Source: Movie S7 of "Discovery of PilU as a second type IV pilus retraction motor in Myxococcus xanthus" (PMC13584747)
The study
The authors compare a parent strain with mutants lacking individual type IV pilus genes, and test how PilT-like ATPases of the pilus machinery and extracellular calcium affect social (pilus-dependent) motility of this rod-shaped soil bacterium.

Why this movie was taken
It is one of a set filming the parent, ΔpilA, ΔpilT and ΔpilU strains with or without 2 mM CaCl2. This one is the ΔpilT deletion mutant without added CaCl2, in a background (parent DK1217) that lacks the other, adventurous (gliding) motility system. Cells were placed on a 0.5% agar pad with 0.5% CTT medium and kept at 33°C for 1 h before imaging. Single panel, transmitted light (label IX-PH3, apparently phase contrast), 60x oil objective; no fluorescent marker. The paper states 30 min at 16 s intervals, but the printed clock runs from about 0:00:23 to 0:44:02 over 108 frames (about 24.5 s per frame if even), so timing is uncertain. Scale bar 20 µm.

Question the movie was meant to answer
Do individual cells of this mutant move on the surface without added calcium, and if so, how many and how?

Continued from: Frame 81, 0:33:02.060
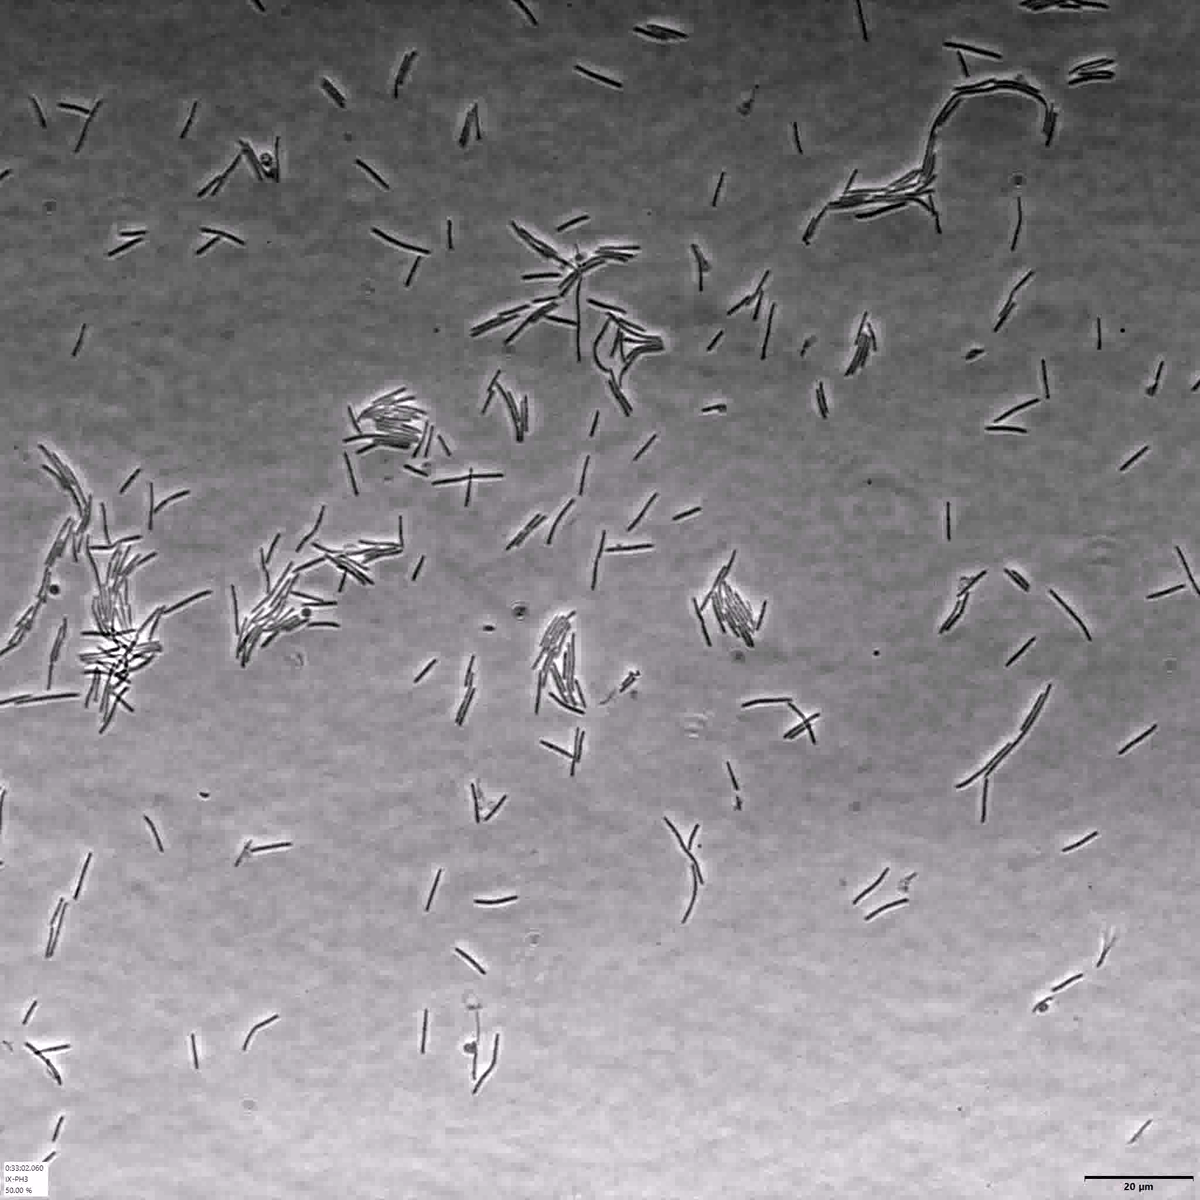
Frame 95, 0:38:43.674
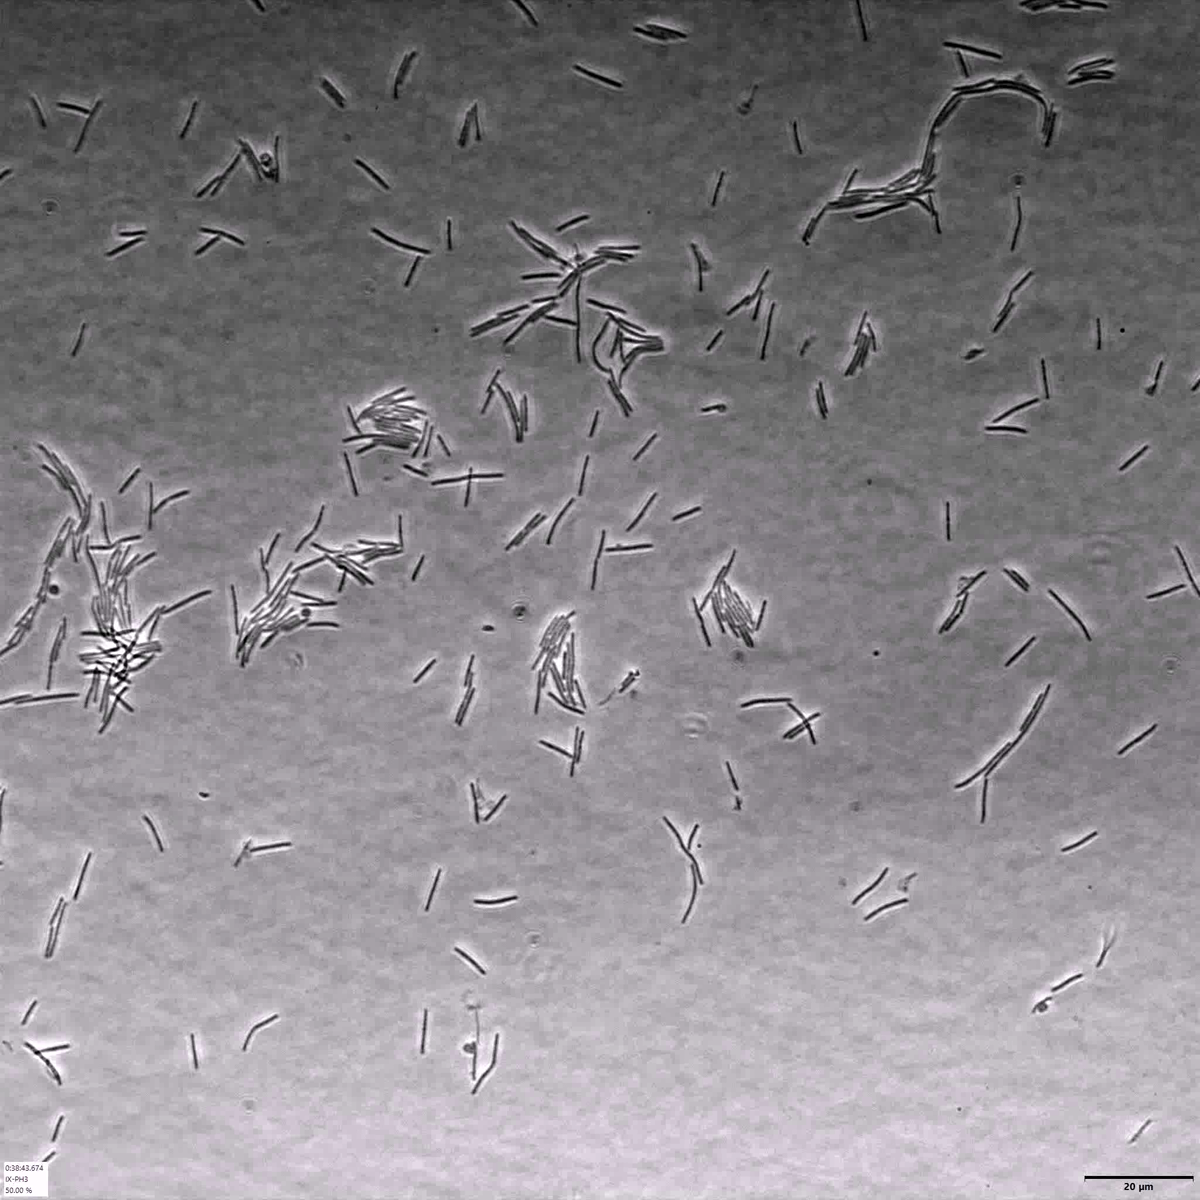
The ΔpilT cells still do not travel over nearly six more minutes. Lone rods, rafts, crossed clusters and the curved file keep their positions and angles, and no pole advances and returns.

Counting the hour before imaging, these cells have now been on the agar for about 100 minutes, so a slow start looks less likely. If they only needed time to adapt to the surface, assemble pili or secrete polysaccharide for pili to grip, some should probably have begun moving by now. No late movers appear, which fits a lasting lack of useful retraction without PilT. Persistently weak attachment without added calcium, or sticking to the agar, would also last.

Growth continues meanwhile. Lone rods are typically about 0.35 µm, or 7%, longer than at the start, with no change in width, which corresponds to a doubling time near six to seven hours. That is somewhat slower than the 4–5 hours reported for this species [PMC4928896], as might be expected on dilute medium. Cells that build envelope at this rate are metabolically active, so lack of energy is an unlikely cause of the stillness.

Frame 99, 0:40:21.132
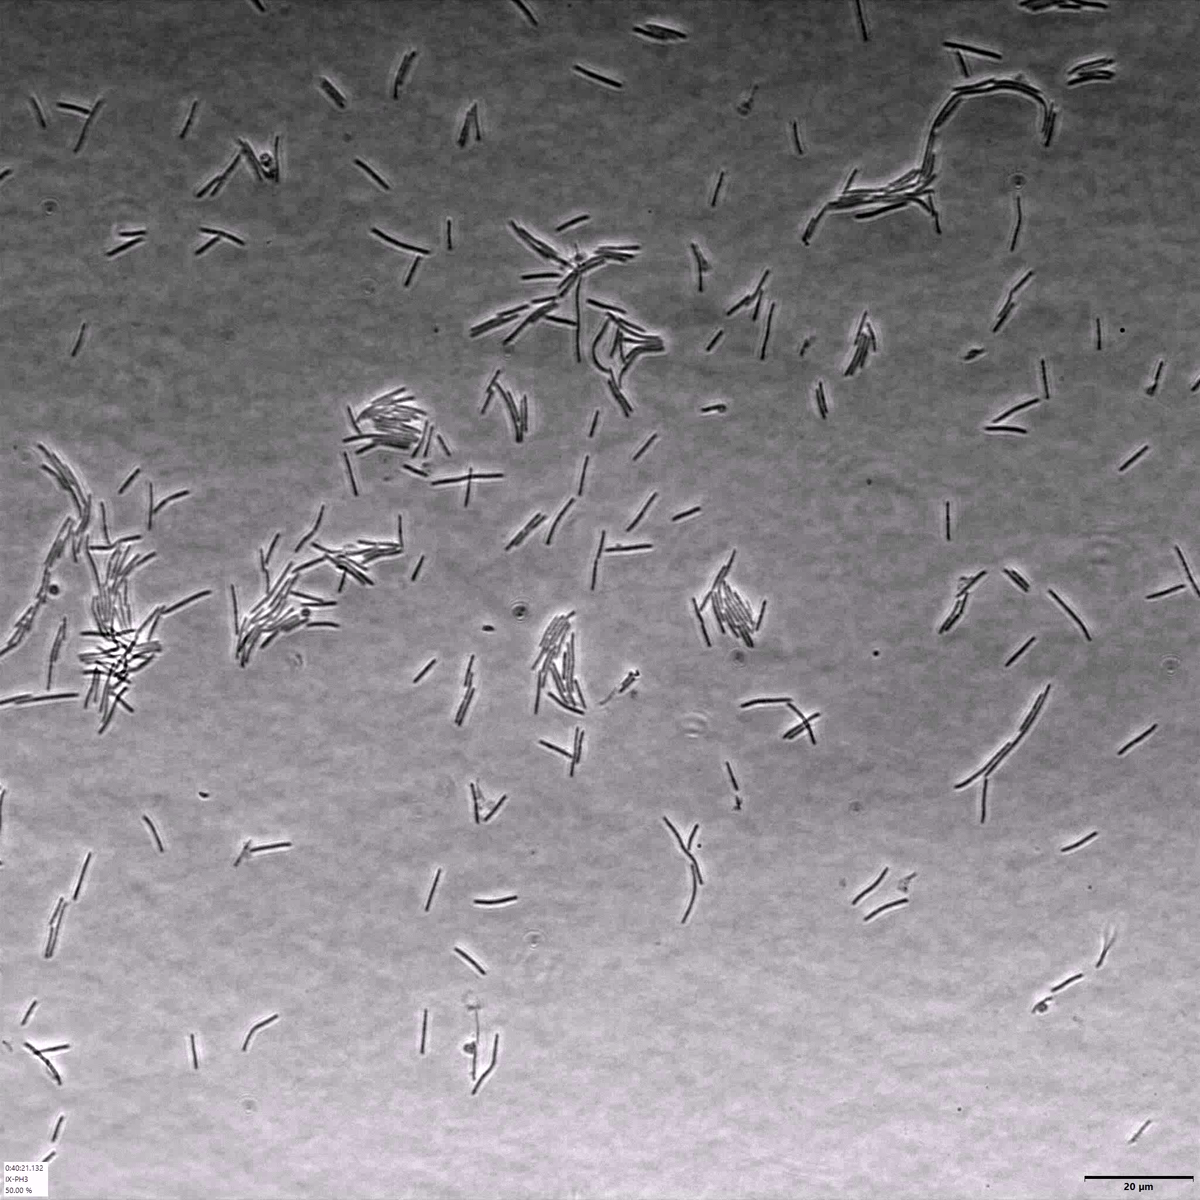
The ΔpilT cells stay in place over these 97 seconds. Lone rods, rafts, crossed clusters and the curved file keep their positions and angles, and no pole advances and returns.

The main gain is a firmer limit on rare movement. With roughly 400 cells watched for 40 minutes and none moving pole first, lasting pulls that shift a whole rod by half a micrometre probably occur less than about once per 5,000 cell-minutes. The two early sideways swings are the only abrupt shifts of that order and did not carry either cell along. Touching cells are not fully independent, so this is approximate.

Whether these cells' pili exert any force remains open. A pilus lacking PilT could pull too weakly to free a rod from the agar, or attach poorly without added calcium, with the same outcome. In the ΔpilA movie without added calcium, from cells with no pilus fibre at all, the cells are just as still, so the pili here add no detectable travel.

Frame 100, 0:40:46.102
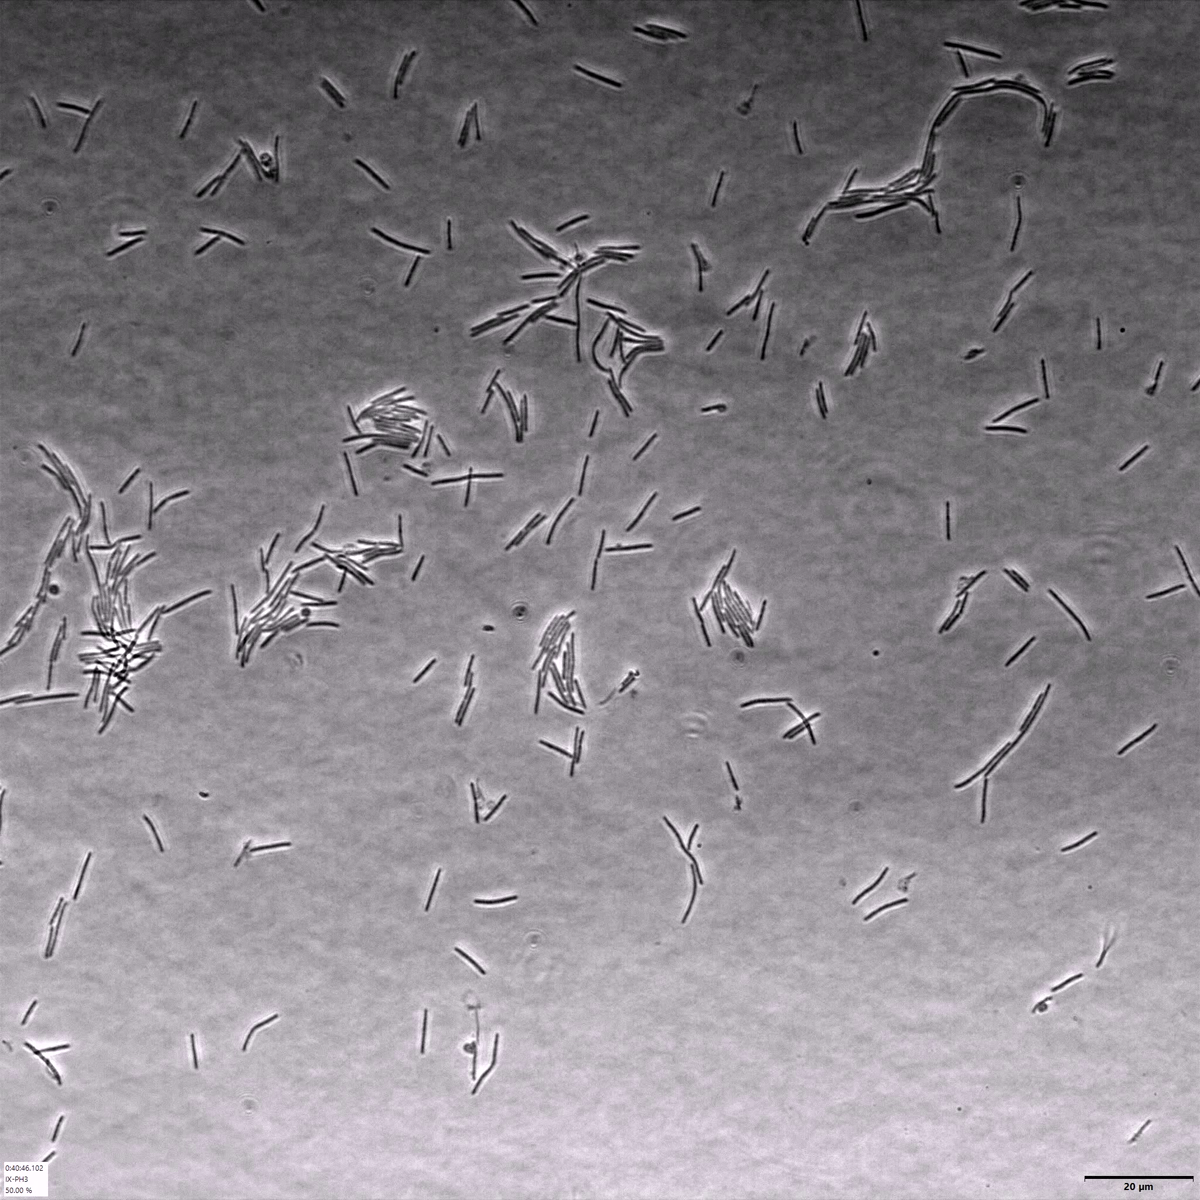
The ΔpilT cells do not move over these 25 seconds. Lone rods, rafts and the curved file keep their positions and angles, so this short step again argues only against a brief, strong pull.

The crossed cells bear slightly on what holds the rods still. Where one rod lies over another, as in the cross beside the compact raft, the upper cell is probably lifted partly off the agar and has less surface to stick to. It might therefore be easier for a pilus to shift, yet each cross keeps its angle and crossing point. This leans a little toward missing pull rather than agar adhesion alone, and fits the loss of PilT. The argument is weak, because the liquid film could still press the upper rod down, its ends may touch the agar, and poor pilus attachment without added calcium would look the same.

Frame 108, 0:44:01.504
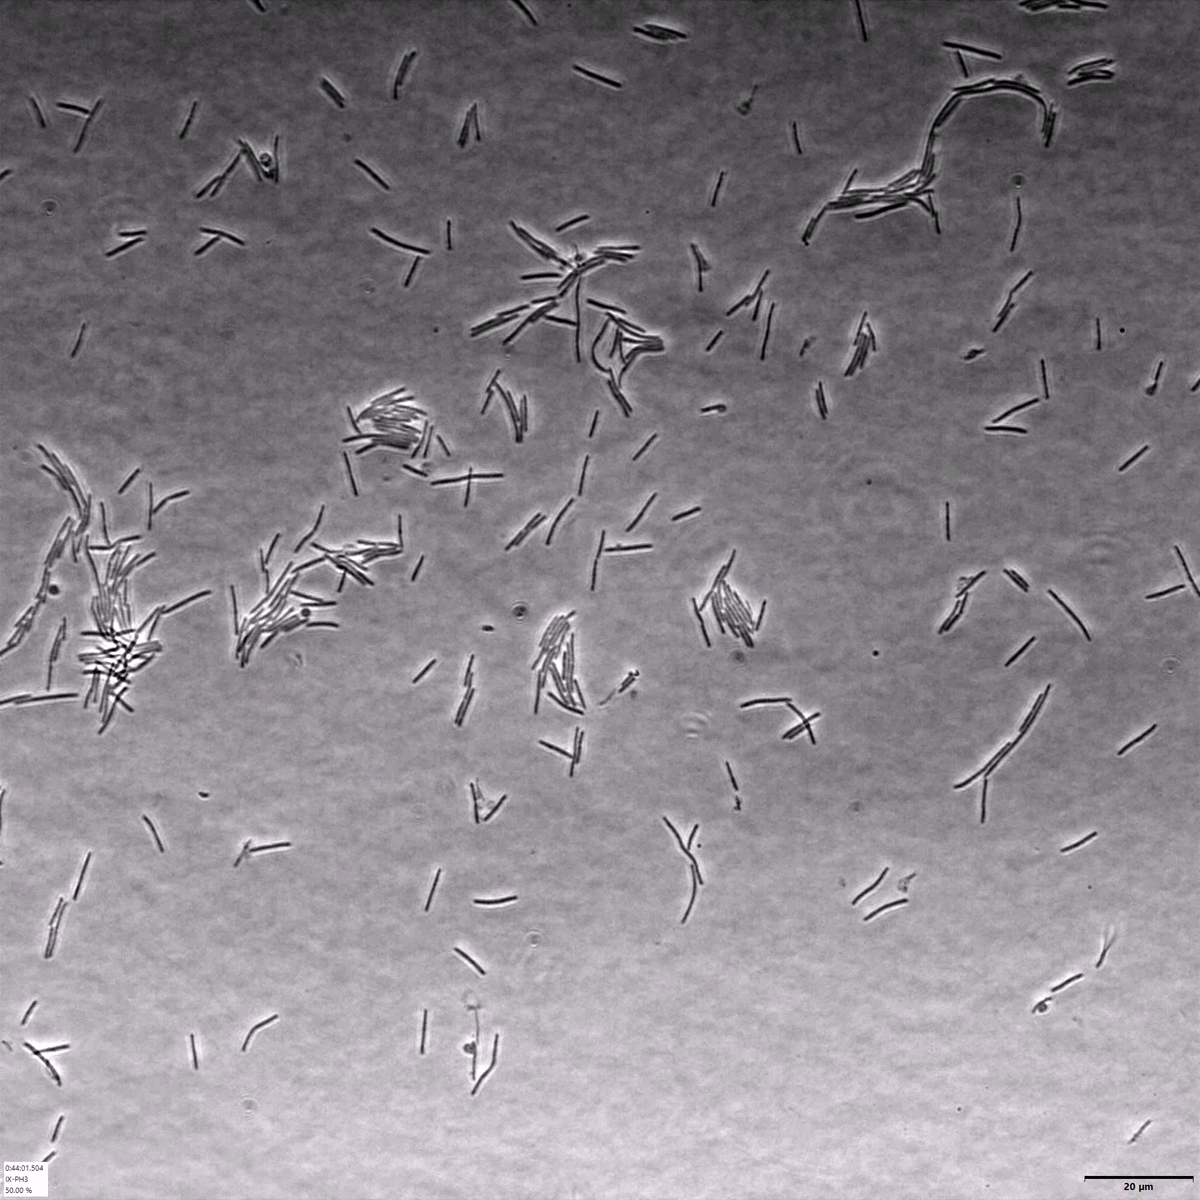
The ΔpilT cells finish the movie almost as they began, with none travelling. Over these last three and a quarter minutes, lone rods, rafts, crossed clusters and the curved file keep their positions and angles, and no pole advances and returns.

For the movie's question, the count is zero travelling cells among roughly 400, about 100 of them clear of neighbours. Those 100 alone would put the true share of movers below about 3%, though a single field makes this approximate. Only two rods shifted abruptly, by one sideways swing each. Lone rods are now about 0.4 µm, or 8%, longer than at the start, so they are alive and growing. If the filming really lasted 30 minutes, as the paper states, the limits on creep and rare pulls loosen by about half, but the conclusion stands.

The parent without added calcium moves readily on the same kind of pad, so neither low calcium nor the agar stops motility by itself. Without PilT, neither PilU nor spontaneous retraction gives detectable travel here. Lost retraction power is the likeliest cause; stronger adhesion or weaker pilus attachment specific to this mutant is not excluded.

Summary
*Myxococcus xanthus* moves socially by extending type IV pili from a pole, attaching them, and hauling the cell forward as PilT powers retraction. These cells lack PilT and gliding motility, leaving only weaker or unpowered retraction as a plausible source of pull. From 0:00:22 to 0:44:01 no cell travels or reverses. Lone rods, rafts, crossed clusters and the long curved file all hold their arrangement at 0:12:40, 0:20:25 and 0:38:43. Two rods in one corner each swing one end sideways once, by about 0.4 and 1.1 µm, between about 0:06:30 and 0:09:50, and then stay put. Late in the movie most rods sit about 0.4 µm from where they began, but specks on the pad shift with them, so this is drift, not motility. Meanwhile lone rods lengthen by about 0.4 µm (8%) without widening. The population is therefore alive and growing slowly but unable to travel. Pili themselves are never visible.

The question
Individual ΔpilT cells do not detectably travel without added calcium: I count zero among roughly 400 cells, about 100 of them clear of neighbours, so there is no mode of movement to describe. The movie answers this clearly for this field and for displacements above about half a micrometre. The first and last frames show it best. The companion movies sharpen the cause. The parent without added calcium moves readily on the same kind of pad and vacates about a third of its starting positions, and ΔpilU cells also move. ΔpilA cells, with no pilus fibre, are as still as these. So neither low calcium nor the agar alone explains the stillness, and lost retraction power is likeliest. Stronger adhesion or weaker pilus attachment specific to ΔpilT remains possible. ΔpilT cells with added calcium also show no obvious travel. The uncertain filming time does not change the count.

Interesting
1. Immobile cells keep growing, with a doubling time near six to seven hours by the printed clock. A bowed cell arc below the star-shaped cluster pushes outward by about 0.5 µm, probably because elongating cells buckle between pinned ends. This spreads cells slightly without pili. Confidence is high for lengthening, moderate for buckling. Drift-corrected imaging for several hours, with a growth inhibitor as control, would test it.

2. The two sideways swings start within about a minute of each other, some 25 µm apart. A local shift of the liquid film releasing bent or weakly held ends could explain both; a rare pilus pull is not excluded. Confidence is high that they happened, low for the cause. Labelled pili, and the same search in several ΔpilA fields, would separate these.

3. Pale material at one end of some rods fades over the movie, and one such rod near the forked group comes to look about 1.4 µm longer and evenly dark. Its end may have been raised or covered at first. A few round, dark bodies could be damaged cells, spheres or debris. Confidence is low. A membrane-integrity dye and focus stacks would help.

4. Rafts and the long curved file were already present at the start and never rearranged. Growth during an hour on the pad could not build them, so cells probably arrived together, held by pili or polysaccharide, or gathered as the drop dried. Confidence is moderate for early assembly, low for the cause. The ΔpilA movie also shows rafts, so pili are not required for such groups; a polysaccharide mutant would be the next comparison.

